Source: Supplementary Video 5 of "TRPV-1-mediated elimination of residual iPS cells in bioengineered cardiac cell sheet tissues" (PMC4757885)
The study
The authors make heart muscle cells (cardiomyocytes) and fibroblasts from human induced pluripotent stem (iPS) cells, to build cardiac cell sheets. They test how a period of culture at 42 °C, or drugs that activate the heat-sensitive channel TRPV-1, affects undifferentiated iPS cells and the heart cells made from them.

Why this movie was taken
It is the 37 °C control of a pair. iPS cell-derived cardiomyocytes were kept for 2 days at 37 °C and filmed 1 week later; the companion movie shows cells given 2 days at 42 °C instead. Single panel, grey transmitted-light view that looks like phase contrast, with no fluorescent marker, so cell types are not labelled. Original magnification ×10. No scale bar or clock is visible in the two frames seen, and the frame interval is not stated. The file has 73 frames, about 40 of them distinct. It is not stated whether these cells were drug-purified cardiomyocytes or a mixed culture.

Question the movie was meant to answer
What activity, if any, do the cells show 1 week after the control treatment, and where in the field?

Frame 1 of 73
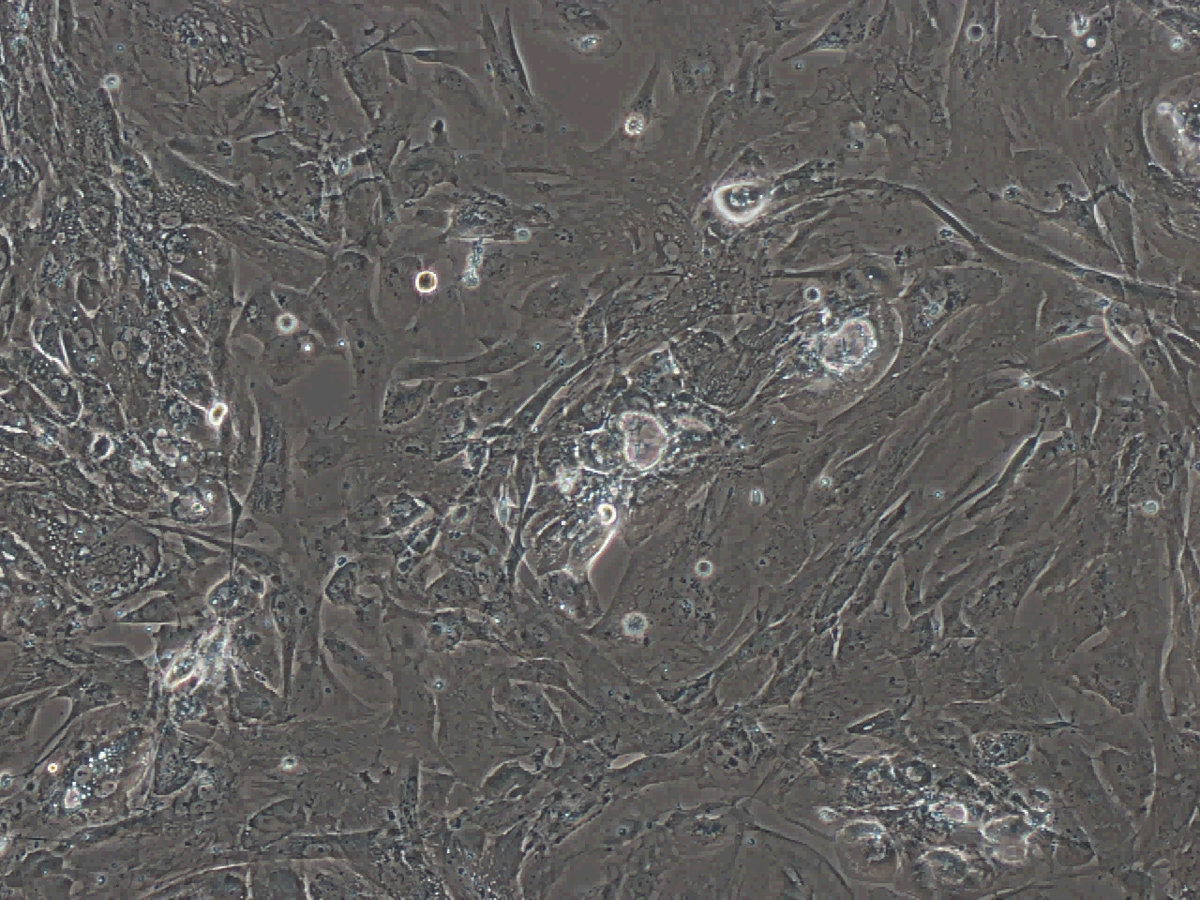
The culture is a patchwork of human iPS cell-derived heart cells one week after the 37 °C control treatment, and the question is whether its cardiomyocytes contract by themselves, and which ones. In iPS-derived cardiomyocytes generally, immature pacemaking currents and calcium cycling through the sarcoplasmic reticulum depolarise the membrane spontaneously; calcium then enters, triggers further release, and lets myosin pull on actin. Gap junctions pass the impulse on, so coupled cells shorten together, while non-contracting neighbours are merely tugged or carry the signal weakly.

Here the cells have attached and spread into a nearly continuous but uneven layer, with a few bare gaps where the substrate shows. Thin, flat and spindle-shaped cells, some aligned in parallel, look fibroblast-like, whereas thicker, granular, phase-bright clusters in the centre, along one side and near the lower edge are probably where cardiomyocytes have gathered. Shape alone cannot settle identity without a marker, and vacuole-like rounded bodies in those clusters could equally reflect stressed or dying cells. A few round, refractile cells sit loosely on top, probably detached or dead. Fine strands link some clusters and could transmit force. One still cannot reveal beating; repeated, synchronous displacement that returns to this resting shape would.

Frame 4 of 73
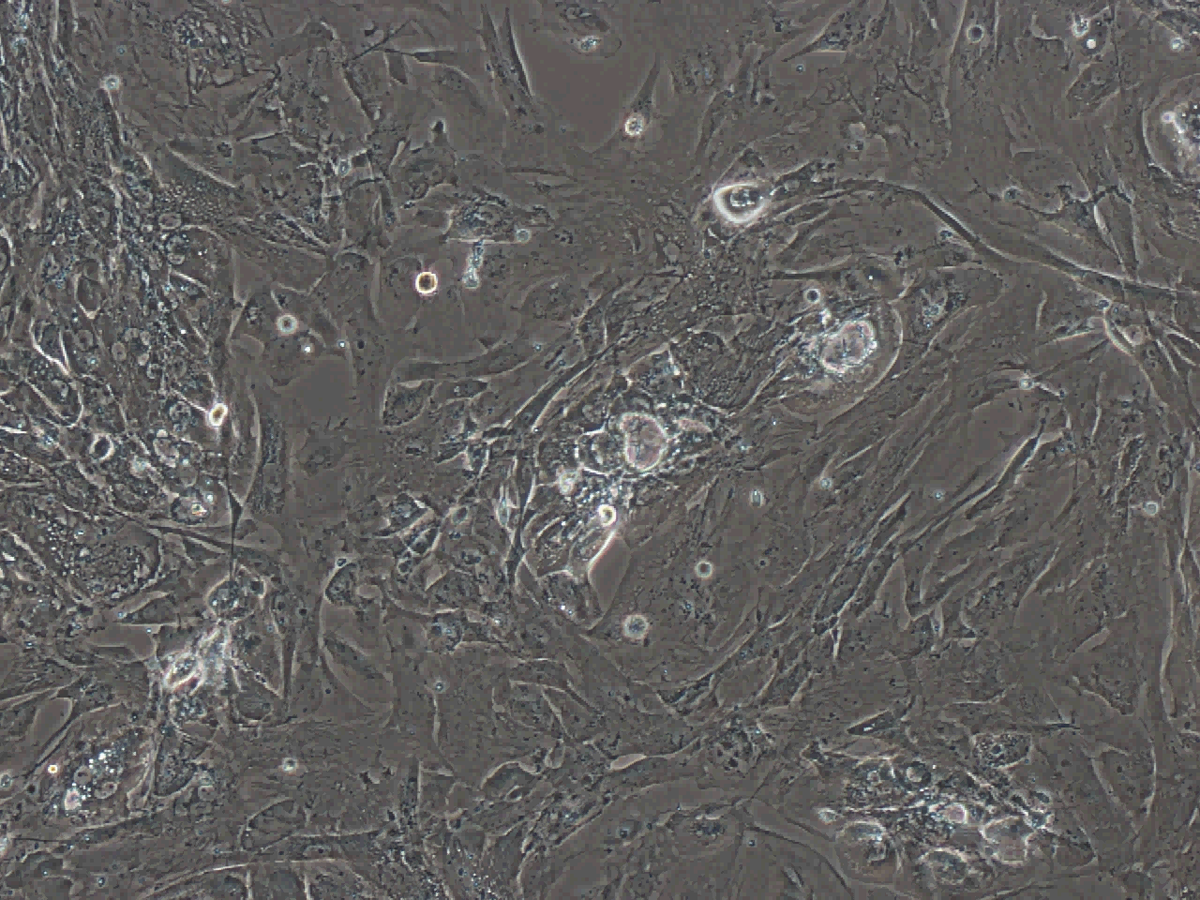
No cell group contracts over this short interval. The only change is shared by everything in view: the dense colony, the central clusters, the flat cells, the bare gap and the loose round cells all shift the same way by less than a tenth of a cell's width. Substrate cannot shorten, so a jolt of the dish or camera explains this better than a twitch, and the colony shows no deformation of its own.

One structure moves much further. The bright body lying on the cluster cut by the field margin swings several times farther than its surroundings, toward the field edge. A loosely attached cell or piece of debris would be thrown this way by moving medium, whereas firmly spread neighbours would not.

The cardiomyocytes, wherever they are, are probably between beats. A contraction should instead draw the cells of one cluster toward each other and leave the flat cells beside it in place.

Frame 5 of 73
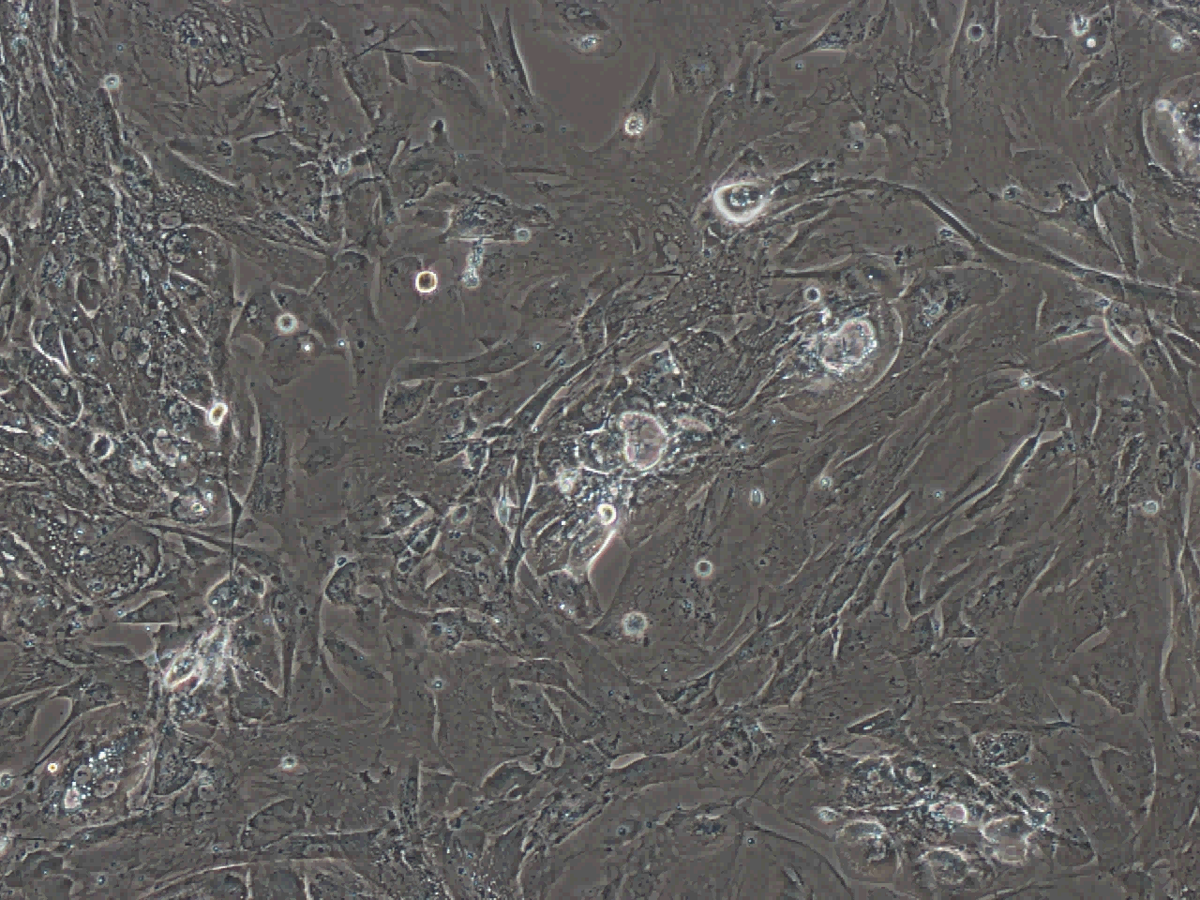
The layer settles back to its starting position, still without a contraction. The flat cells, colony, central clusters and bare gap all return together by the same tiny distance, so the shift seen just before was a jolt rather than muscle activity.

The bright body on the cluster at the field margin swings back within the same frame, away from the field edge, and slightly overshoots where it started. The granular cells beneath it and the curved rim around them move only with the rest of the field. A rebound by one body, timed with the return of the whole field, fits a loosely tethered cell or clump rocking in the medium. Cardiomyocytes pulling on it should have deformed the cells it rests on.

None of the thick clusters changes shape, so any cardiomyocytes in them are at rest. In such cells the membrane would meanwhile be drifting toward the threshold for the next action potential, but nothing here reports voltage or calcium.

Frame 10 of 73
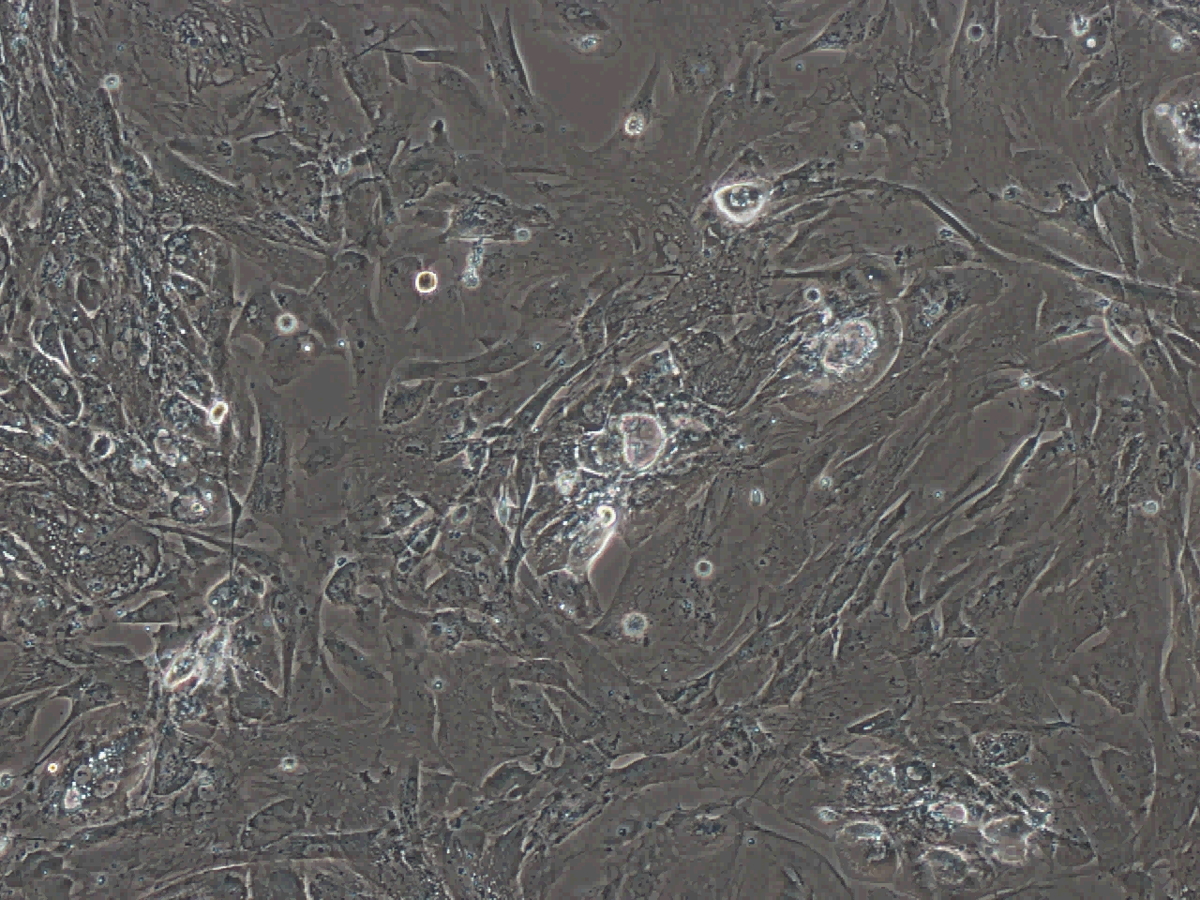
The culture beats. After four quiet frames, cells in the dense colony, in both central clusters, in the bright cell at the head of the long strand, in the cluster near the lower edge and in the cluster cut by the field margin all move within the same frame. The large rounded body in one central cluster is carried toward the end bearing the small bright ring-shaped cell, and the colony's granular cells draw toward its edge, taking the bright border cell with them.

This is active shortening: each cluster converges on itself, while the bare gap, the flat cells and the loose round cells stay exactly where they were. In heart muscle, calcium entry triggers release from the sarcoplasmic reticulum and myosin pulls on actin. Simultaneous onset in separate clusters suggests that one impulse reaches them all.

The loose bright body at the margin wobbled and settled before the beat began, which again marks its earlier swing as passive.

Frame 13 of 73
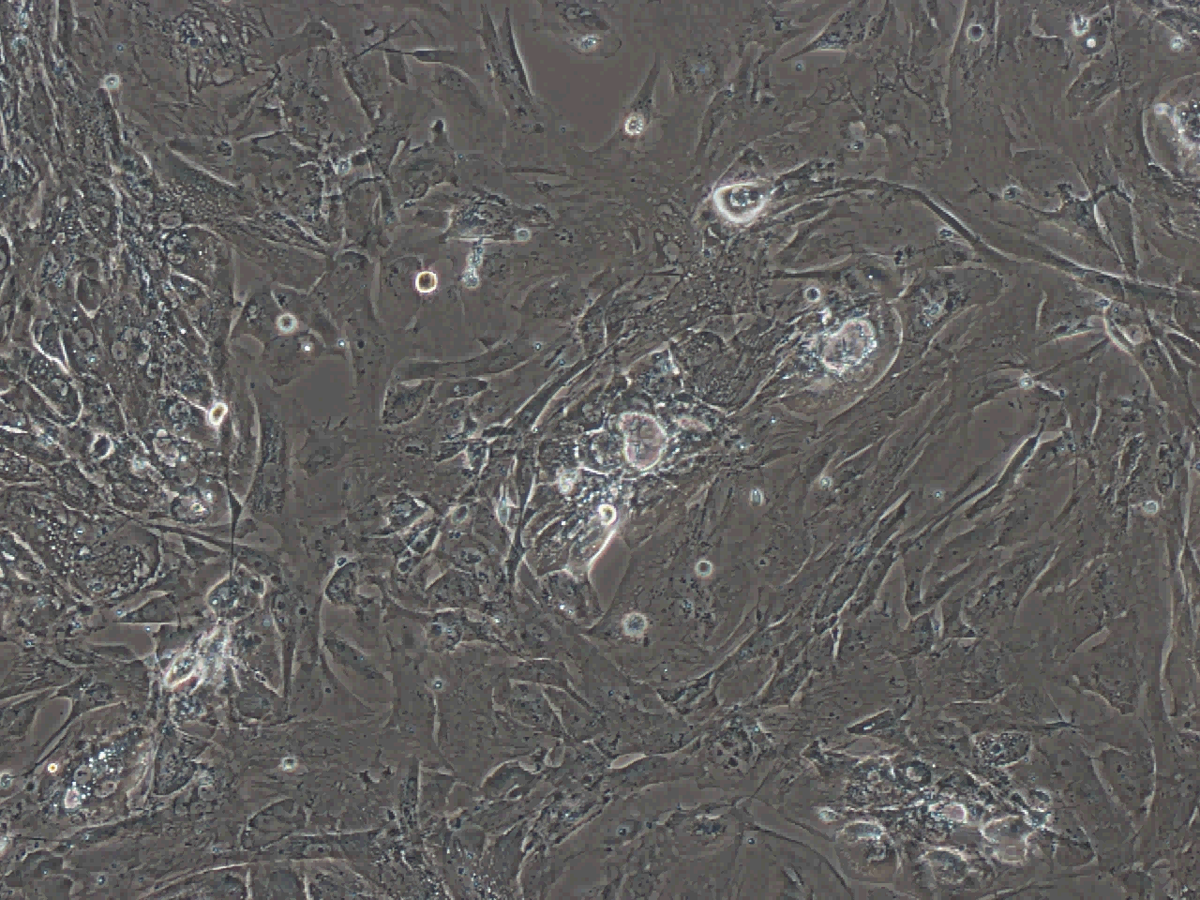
The first beat reaches its peak and most of it relaxes. The clusters shorten a little further in the next frame, hold for about one more, then spring back, so that most have lost well over half of their displacement by the end of the interval. At the peak, the large rounded body has moved by roughly a twentieth of its own width, and granular cells at that cluster's end by more. The colony's border cell moves out and back with its neighbours.

In heart muscle, SERCA returns calcium to the sarcoplasmic reticulum and exchangers expel it, myosin lets go of actin, and stretched attachments recoil. The colony and the rounded body's cluster recover quickly; the bright cell at the strand's head and the cluster near the lower edge lag slightly.

A small cluster in the corner below the colony hardly moved at the onset, but joined one frame later and is still displaced. It may receive the impulse late, or be dragged slowly by its neighbours. The flat cells and tapered strand do not visibly move.

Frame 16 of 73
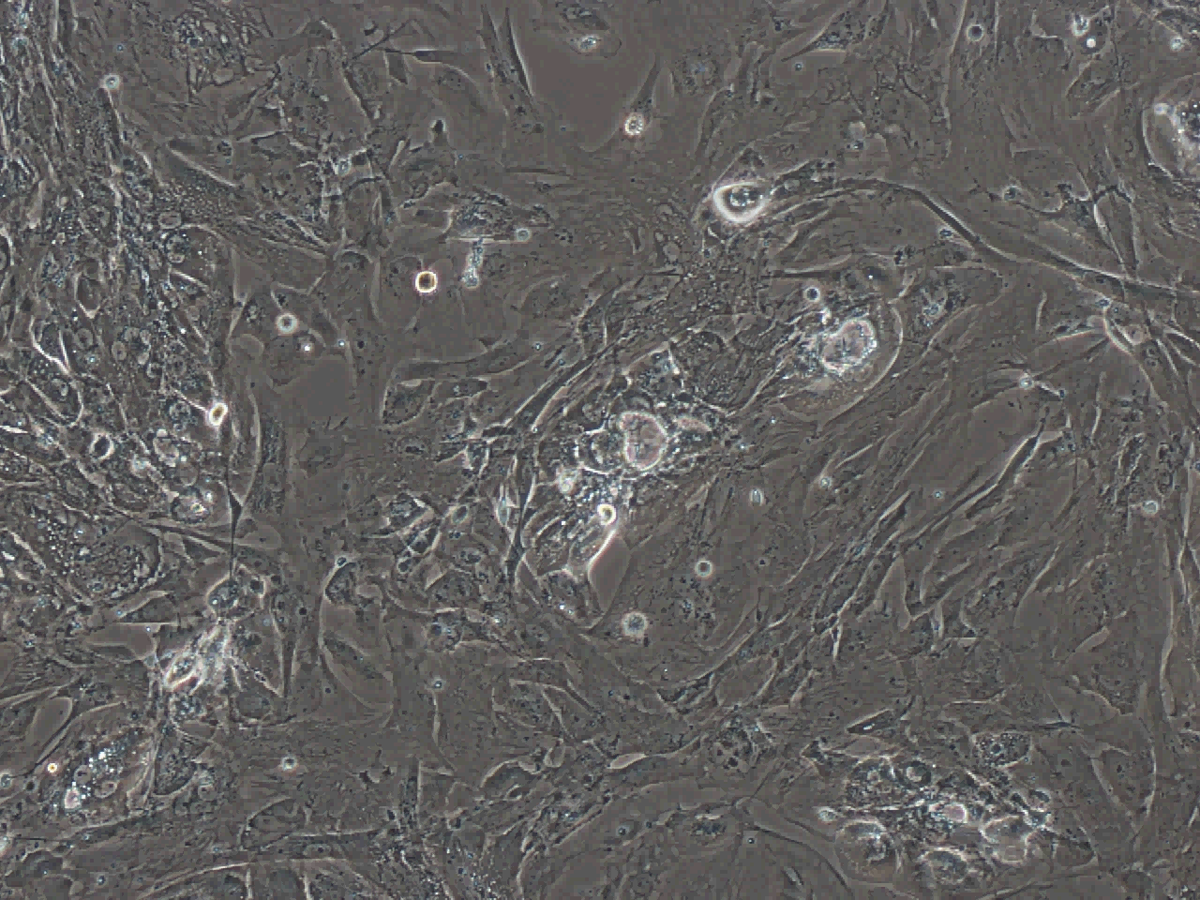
The cardiomyocytes finish relaxing and the culture enters diastole. In the dense colony and both central clusters, the last small part of the displacement fades, and the rounded body, the ring-shaped bright cell and the border cell settle close to the positions they held before the beat. The small corner cluster below the colony, which was still pulled over, recoils more slowly and has come only about half way back just before the interval ends.

A fast first recoil followed by a slow tail fits muscle whose force falls quickly as calcium is cleared, while stretched cells and matrix creep back afterwards. Slow recoil in the corner cluster could reflect prolonged contraction there or softer attachments.

Nothing shortens now. In resting iPS-derived cardiomyocytes generally, pacemaking currents and calcium-driven exchanger current bring the membrane back toward threshold. One beat shows that these clusters contract, but a repeat is needed to show a rhythm.

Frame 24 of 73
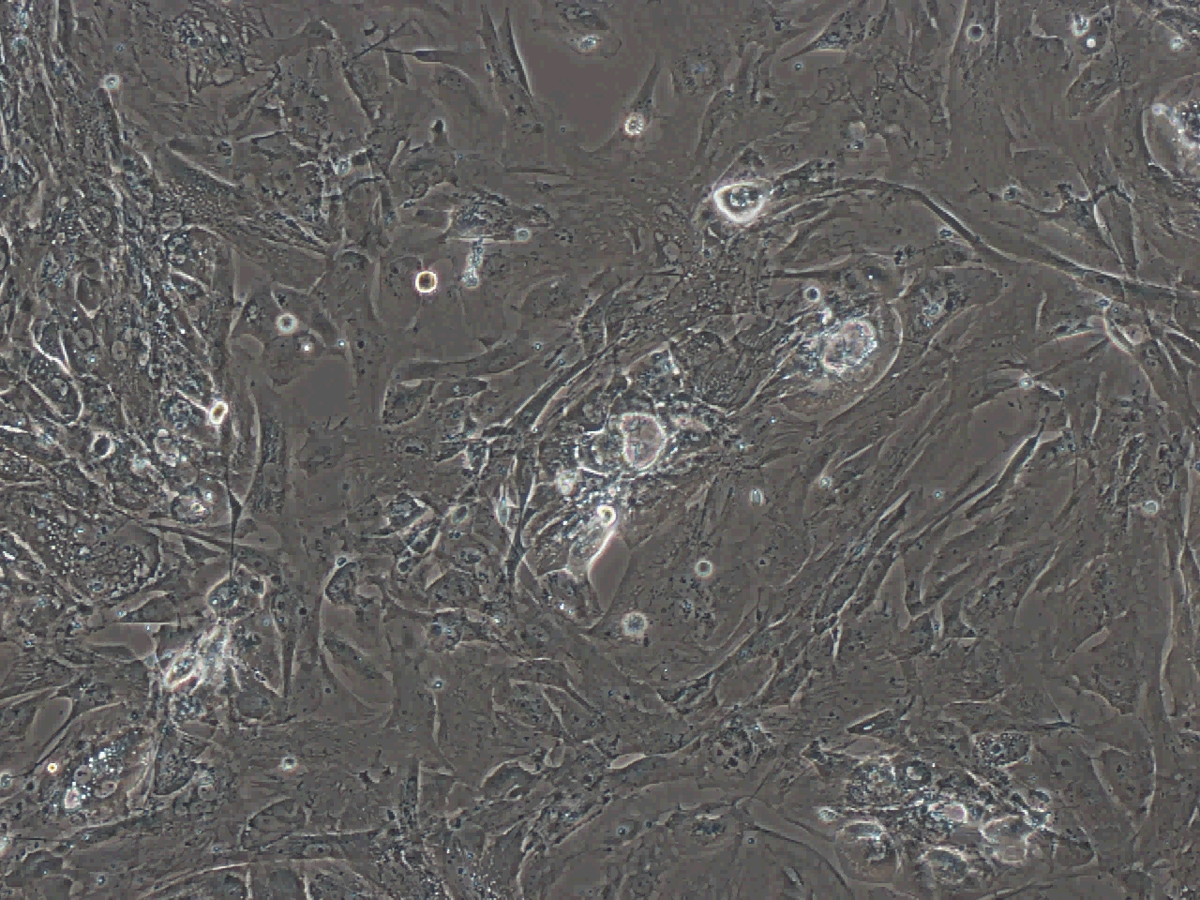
A second beat begins after a clear diastolic pause. The clusters lie still until the final frame, when the dense colony, both central clusters, the bright cell at the strand's head and the clusters at the lower edge and field margin all move in the same directions as before. This onset comes 14 frames after the first. Repetition in the same places rules out a one-off nudge and shows that the cardiomyocytes fire spontaneously.

The movement has reached about half to three quarters of what the first beat produced. The colony is furthest along and again pulls its bright border cell, while the corner cluster below it has not yet started, as in the first beat. That delay recurring suggests a real lag in activation or force transmission.

The flat cells, bare gap and tapered strand stay in place. The thick clusters therefore contract together across a field of cells that neither shorten nor visibly stretch.

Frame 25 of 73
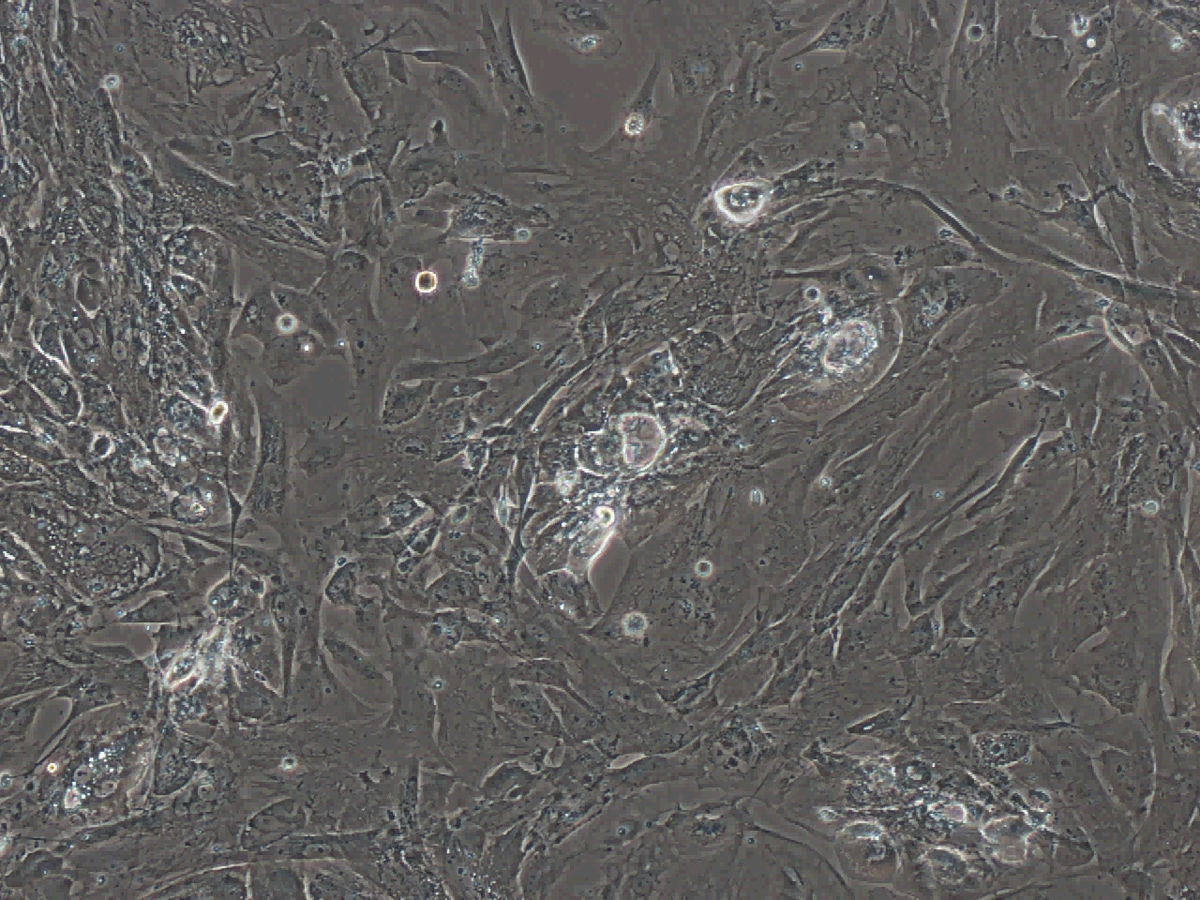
The second beat reaches its peak. In one frame the colony, both central clusters, the bright cell at the strand's head and the clusters at the lower edge and field margin complete their shortening, to almost exactly the displacement of the first beat. The large rounded body loses the corner on its side as it is drawn toward the ring-shaped bright cell, and the colony's border cell moves inward with the cells around it. Equal strokes suggest a similar calcium release and force each time.

Within the rounded body's cluster, cells converge near the ring-shaped bright cell while the opposite side is stretched. Force is probably generated mainly at that end, and the body itself is carried along. The colony likewise converges close to its edge.

The corner cluster below the colony now joins, one frame behind the others. The bare gap and flat cells do not change at all, and the tapered strand is not visibly tugged, so the force is absorbed close to each cluster.

